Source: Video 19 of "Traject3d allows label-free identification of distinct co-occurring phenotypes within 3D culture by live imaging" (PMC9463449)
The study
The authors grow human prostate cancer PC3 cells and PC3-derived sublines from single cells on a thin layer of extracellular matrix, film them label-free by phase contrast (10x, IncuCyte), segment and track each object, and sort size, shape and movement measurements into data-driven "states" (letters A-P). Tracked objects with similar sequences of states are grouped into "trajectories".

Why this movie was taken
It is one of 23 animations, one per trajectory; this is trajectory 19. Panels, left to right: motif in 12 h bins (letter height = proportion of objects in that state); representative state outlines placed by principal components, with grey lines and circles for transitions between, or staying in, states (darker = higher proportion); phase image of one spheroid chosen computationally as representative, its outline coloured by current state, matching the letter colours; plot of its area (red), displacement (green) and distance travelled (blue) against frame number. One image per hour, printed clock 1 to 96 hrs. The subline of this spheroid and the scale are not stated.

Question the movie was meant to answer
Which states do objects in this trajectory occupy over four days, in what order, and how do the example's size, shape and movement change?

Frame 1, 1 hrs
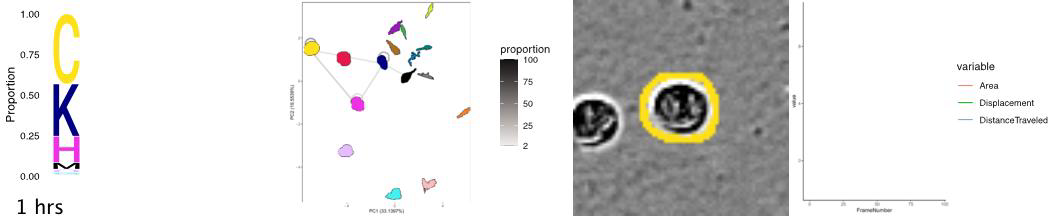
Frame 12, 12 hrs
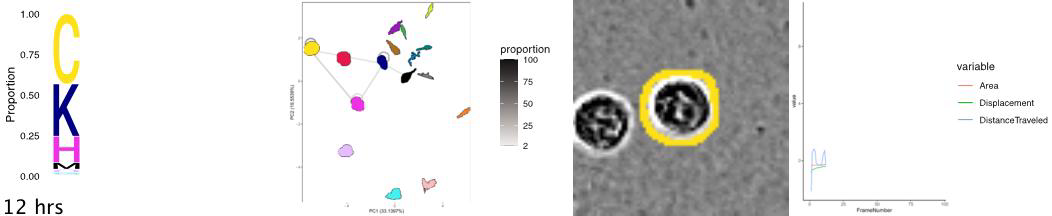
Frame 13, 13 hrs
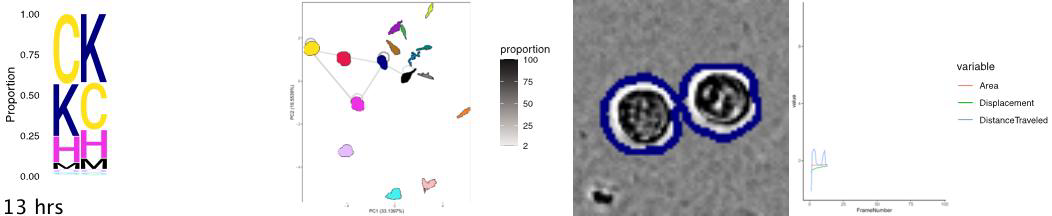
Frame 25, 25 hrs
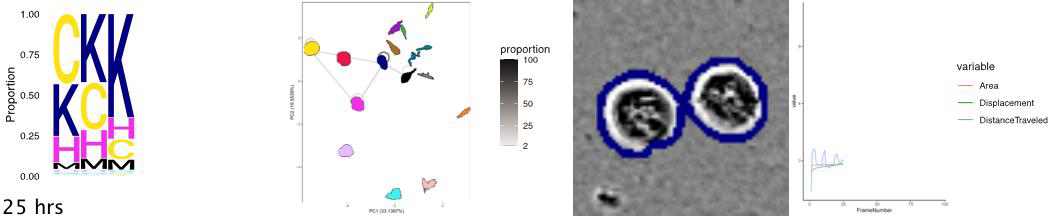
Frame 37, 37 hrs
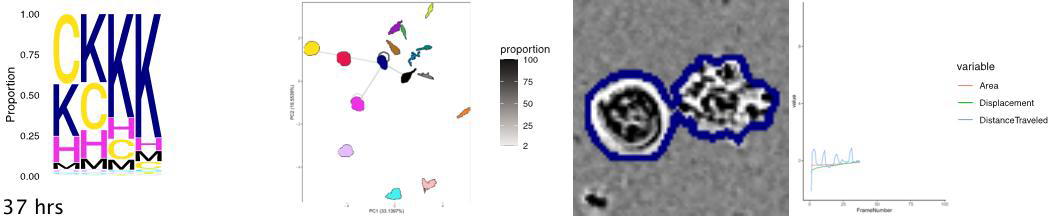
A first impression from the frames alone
The rim arc appears to predate pairing and to keep one direction while the interior reshuffles. Frames: concentric dark and bright lines lie along the partner-facing rim of the former neighbour as early as 1 to 14 hrs. A similar crescent is faintly visible on the same image side of the originally tracked body at 11 to 12 hrs, where it faces away from the neighbour. The arc later becomes long and sharp (58, 71, 79, 84, 87, 89, 93 hrs) but keeps its direction while seams and lobes inside change hourly. Inference: a cell carried in a rearranging mass should move round it, so a fixed direction suggests uneven phase illumination, or a cell anchored to matrix or to the remnant. The corner at 71 hrs and the notch at 79 hrs still favour a real layer in part. This weakens the notes' trend toward a thin peripheral cell and adds a testable directional argument.

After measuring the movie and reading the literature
One-sided rim arc is mostly a lighting artefact
The thin crescent on one side of these cancer-cell clusters follows a one-sided weakening of the halo that two touching clusters share and that two solitary clusters in other movies show at other angles, so uneven phase-contrast lighting is its likeliest main cause, although the edge facing the dying partner may add to it.

The decisive tests, rotating the plate, mapping raw fields and labelling membranes, could not be run. What follows is an argument from direction in one pair of clusters and two solitary clusters.

Two round PC3 clusters meet at about 13 h. One breaks down from about 29 h into a ragged remnant; the other grows and carries a thin crescent on its lower-right rim. Was this a flattened cell facing the remnant, or lighting?

Before breakdown, the right-hand cluster has a weaker halo at -30 degrees than opposite in 26 of 26 frames, though its partner lies at -170. The left-hand cluster is thinnest on nearly the same side: the paired median difference is 23 degrees over 14 frames. The cropped neighbour agrees in 12 of 12 frames. The one-sided halo therefore predates breakdown and ignores where the partner is. The arc itself is rare then, in 6 of 26 and 2 of 14 frames, so the first reader's early arcs are real but sparse.

Two solitary clusters show the same thing without any partner: Video 20 has arc and thin halo both at -72 degrees, Video 18 at 105 and 108 in its first 48 h. Averaging in fixed image orientation leaves a crescent at a different angle in each, and the measure turns with the image. This favours optics. Off-centre phase illumination from curved liquid is documented in well plates, but that it happened here is inferred.

Several results limit the claim. The growing cluster's arc does not strictly keep one direction: it lies at -2 after breakdown and -11 later, nearer the remnant at +12, and is strongest in the sector facing it. At 29-57 h, arc and thin halo are within 60 degrees in only 11 of 21 frames. Still, late flanks are unequal, with the clockwise side stronger in 32 of 39 frames, which a contact structure alone would not predict. Videos 14 and 17 show no coherent arc, Video 14 pairs agree loosely, and debris shows no matching asymmetry. A shared matrix tilt would also give a common direction.

The best reading is a mainly optical one-sided rim, with a likely contribution from the contact edge late on. The paper's passages and figures examined do not discuss it, though Supplementary Fig. 11B shows such crescents. Its use is as a caution: check neighbours in the same field before reading a rim arc as a cell.

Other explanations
1. Contact edge, or a thin cell, on the remnant-facing rim: about 10% as main cause; about 40% that contact of any kind adds to the late left-body arc. For: arc moves from -58/-36 to -2/-11, near the remnant at +12, and is strongest in the facing sector. Against: solitary bodies have arcs; the right body's arc is on its far side; flanks are unequal (32 of 39). A labelled cell was not tested.
2. Body anchored to matrix or remnant: about 3%. Against: shared direction before breakdown; left interior correlation 0.04 at 1 h. Right interior, 0.44, is less clear.
3. Shared tilt or slope of matrix or plate: about 4%. It also gives a common direction within a field; not separable without rotating the plate.
4. Outline or segmentation bias: about 3%. Against: the cropped neighbour without an outline shows it in 12 of 12 frames, and results rotate with the image. The outline may hide dim rim, so absolute halo width is not trusted.

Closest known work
Nearest: PMC11972447 (opened at passages): inclined liquid in wells offsets the condenser annulus from the phase ring by a measurable vector, up to sickle-shaped illumination. Same: a directional offset. Differs: no rim arcs on spheroids in the passages read.
PMC10082838 (opened at passages): meniscus effect; phase contrast holds over only 2.3% of a 96-well-plate well. Same plate format; differs as above.
PMC5364506, PMC6988830 (search abstracts only): halo and shade-off are known phase-contrast artefacts.
PMC9463449 (source, opened): same object, no mention found.
Left as new: only a caution that one-sided rim arcs in these movies follow image direction in some bodies.

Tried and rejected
First arc score picked up interior texture; replaced by a longer-arc score. First crop was at the wrong columns, redone. The main neighbour's full direction (-126) is invalid because its left side is cropped; only the right half was used. Debris as a point test: no matching asymmetry. Whole-field figures could not be measured. My first draft said arc and halo directions agree throughout; a check shows they do not at h 29-57 or in Videos 14 and 17, so the claim was narrowed and its probability lowered from 88% to 80%.

